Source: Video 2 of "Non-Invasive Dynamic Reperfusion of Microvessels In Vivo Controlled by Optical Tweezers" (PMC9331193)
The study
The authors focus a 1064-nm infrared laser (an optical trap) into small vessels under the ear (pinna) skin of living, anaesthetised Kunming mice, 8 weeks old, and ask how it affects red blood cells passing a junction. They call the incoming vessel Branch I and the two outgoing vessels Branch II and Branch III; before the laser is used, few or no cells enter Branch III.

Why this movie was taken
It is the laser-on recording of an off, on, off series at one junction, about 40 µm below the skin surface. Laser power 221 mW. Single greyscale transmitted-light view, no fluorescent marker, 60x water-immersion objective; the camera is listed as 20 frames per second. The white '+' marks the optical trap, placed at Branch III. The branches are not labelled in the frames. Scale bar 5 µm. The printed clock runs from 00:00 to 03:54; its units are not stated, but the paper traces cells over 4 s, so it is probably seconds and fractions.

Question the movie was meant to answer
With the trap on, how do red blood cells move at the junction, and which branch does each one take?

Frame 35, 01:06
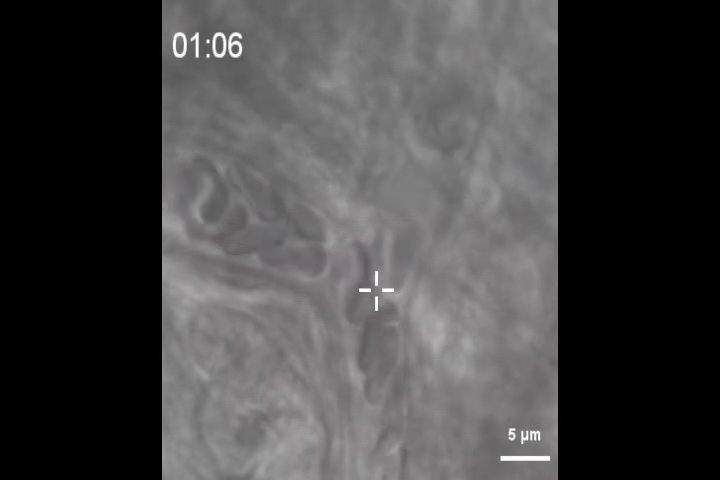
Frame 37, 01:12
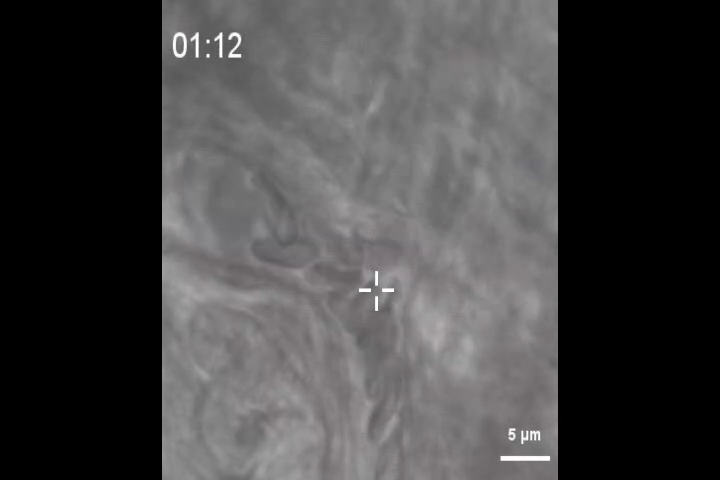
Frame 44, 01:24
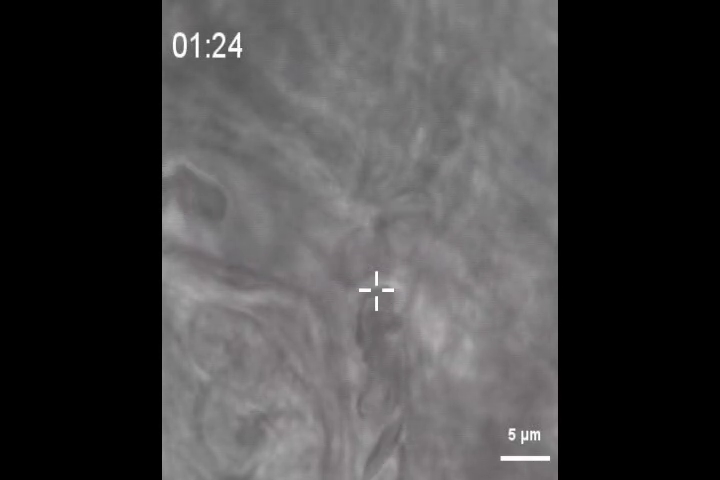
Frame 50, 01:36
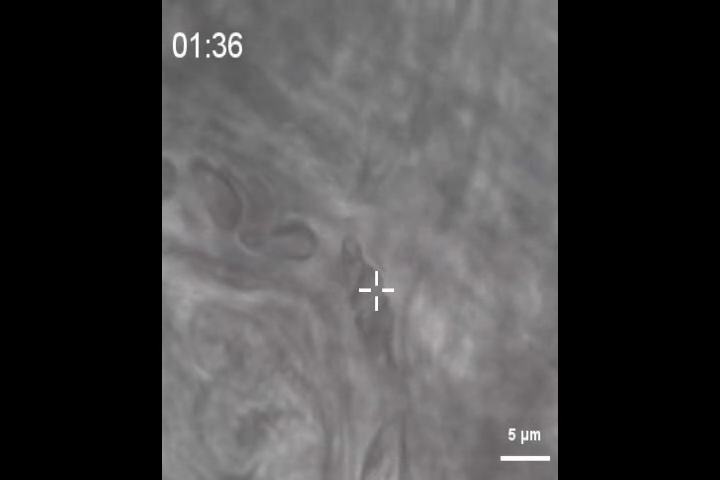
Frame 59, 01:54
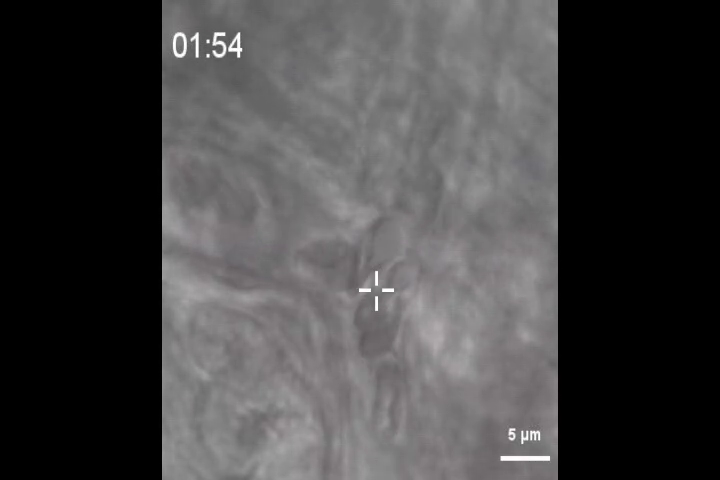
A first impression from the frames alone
A red cell's side of passage around the trap goes with its outlet, even for pairs arriving together. The frames show paired cells parting around the focus (01:06, 02:45, 02:54-02:57). The near-side partner merges with the body in Branch III and the upper or far-side partner appears in Branch II. Touching the focus does not predict the outlet: the arched cell at 00:51 touches it and still goes to Branch II. Established knowledge: in small forks a cell usually follows the streamline its centre occupies. Inference: the trap may act by moving the dividing streamline sideways by a cell radius or less, not by capturing cells. That would explain why it biases the outlet without taking every cell.

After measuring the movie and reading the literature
Trap diverts cells already hugging the side-branch wall
With the laser on, 12 of 14 hand-read red cells riding near the side-branch wall entered that branch, against 1 of 16 with it off; a direct short-range pull by the laser, as the authors describe, would explain this, but the cause was not tested.

Blood arrives at this mouse-ear fork through Branch I, and without the laser nearly all cells swing up into Branch II. The first reader proposed that, with the trap on, the side on which a cell passes the focus goes with its outlet, and that the trap nudges a dividing line and does not catch cells.

Three tests that would settle this could not be made: a laser-off boundary fit (one of 21 hand-read cells entered Branch III), a comparison with an empty trap (never seen), and a second tracked laser-on vessel.

I removed the video pulldown, leaving 79 true images 50 ms apart. At the fork itself the rule is nearly a tautology, since a low cell is already at the mouth of Branch III. Of three named pairs, one behaves as described (02:54-02:57), one was cells in succession (01:06) and one contains a probable exception (02:45). The cell at 00:51 does touch the focus and leave by Branch II.

The useful test is upstream. In 25 hand-read cells, lateral position 3-9 µm before the trap went with outlet, AUC 0.88, or 0.81 with reading error; I was not blind and 11 readings were low-confidence. Of low-riding cells, 12 of 14 entered Branch III with laser on and 1 of 16 off. A tracking-free correlation puts the origin of Branch II traffic 0.7-0.8 µm higher with laser on. That number is weak: the laser-on peak only equalled its null, incoming cells rode higher in that recording, local tissue differs slightly, and the Branch III lip centroid did not move.

The no-capture mechanism is disfavoured, not excluded. A dark body sits beneath the focus in all 79 laser-on images, against 18% and 0% of control frames. One cell is drawn across the focus for about 150 ms, then goes to Branch II. With the laser off, a cell can poke into Branch III and swing away. The simplest account, inferred, is a short-range pull on cells passing close. Whether held cells redirect later arrivals is untested.

The source paper already plots these tracks: in Fig 2E low tracks go to Branch III and high ones mostly to Branch II, with overlap. Its text gives the short action range, redirection and stretch-and-escape, but no analysis of lateral position. A laser-free fork study reports that few cells cross the dividing surface, mostly lingering ones. What is left is a small tally from one vessel and four seconds: a known kind of sorting, seen with a trap.

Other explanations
1. Dividing streamline moved without capture (first reader), about 10%. For: position still predicts outlet; shift below 1 µm. Against: body under the focus in 79/79 images, one stretched cell, exceptions A and B.
2. Recordings differ in incoming cell positions or local tissue, with no true boundary shift in the centroid measure, about 10% for the centroid shift alone. For: more upper-side cells with laser on; about 2.7 px shift at the bright spot right of the fork though bottom-left tissue agrees to 0.4 px. Against: low riders 12/14 versus 1/16, and far more traffic in III with laser on.
3. More flow in III for unrelated reasons (heating, tone), about 5%. For: not measured. Against: few or no cells in III before and after.
4. Held cells partly block the mouth or crowd others, a possible contributor (about 15%, not exclusive). For: B meets an occupied trap and goes to II; such blocking is proposed for lingering cells. Against: occupied in every image, so no contrast possible.
5. Tautology: at the apex a cell's side is already its outlet mouth. True; only the upstream measurements count.
6. Video artefact: mixed and duplicate frames exist and were removed for hand reading; the correlation test used all frames.

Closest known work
Nearest: PMC9331193 (opened; the source): same movie, paths plotted, short range, position dependence and stretch-and-escape described. Left as new: only a tally of outlet against upstream position and a rough size for the on-off difference.
PMC11480766 (opened passages): microfluidic fork, no laser; cells near the separation surface linger at the apex; 4.8% of all cells but 32.6% of lingering cells cross the symmetry axis; lingering cells may partly block a branch and push others across. Same: position mostly sets outlet, exceptions near the boundary. Differs: no trap, not in vivo.
PMC13351919 (opened passages): in vivo lingering at forks, healthy versus rigid cells. Same: residence at the apex. Differs: no laser, outlet not fitted to position.
PMC4735796, PMC10767057, PMC5114676, PMC11278515: abstract openings only; fork partitioning and optical-fibre sorting on a chip.

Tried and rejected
Patch persistence under the trap was inflated by the white cross (lag-16 r 0.89); masked, it is 0.48 against 0.15 and 0.09. The III-lip signal is not a measure of entry: laser-off cells dip there and return, and its centroid did not shift with the laser. Lip-to-II lagged correlation did not separate on from off (0.03-0.23 on, 0.16-0.34 off1, 0.02-0.10 off3). Laser-on II-gate peak correlation only equalled its null. Kymographs show denser traffic in III on, but are too crowded for cell-by-cell reading. Not run: blinded tracking, a centroid matched for incoming distribution, a laser-off boundary fit (one entry), an empty-trap comparison (no empty frames), tracking of Video4.

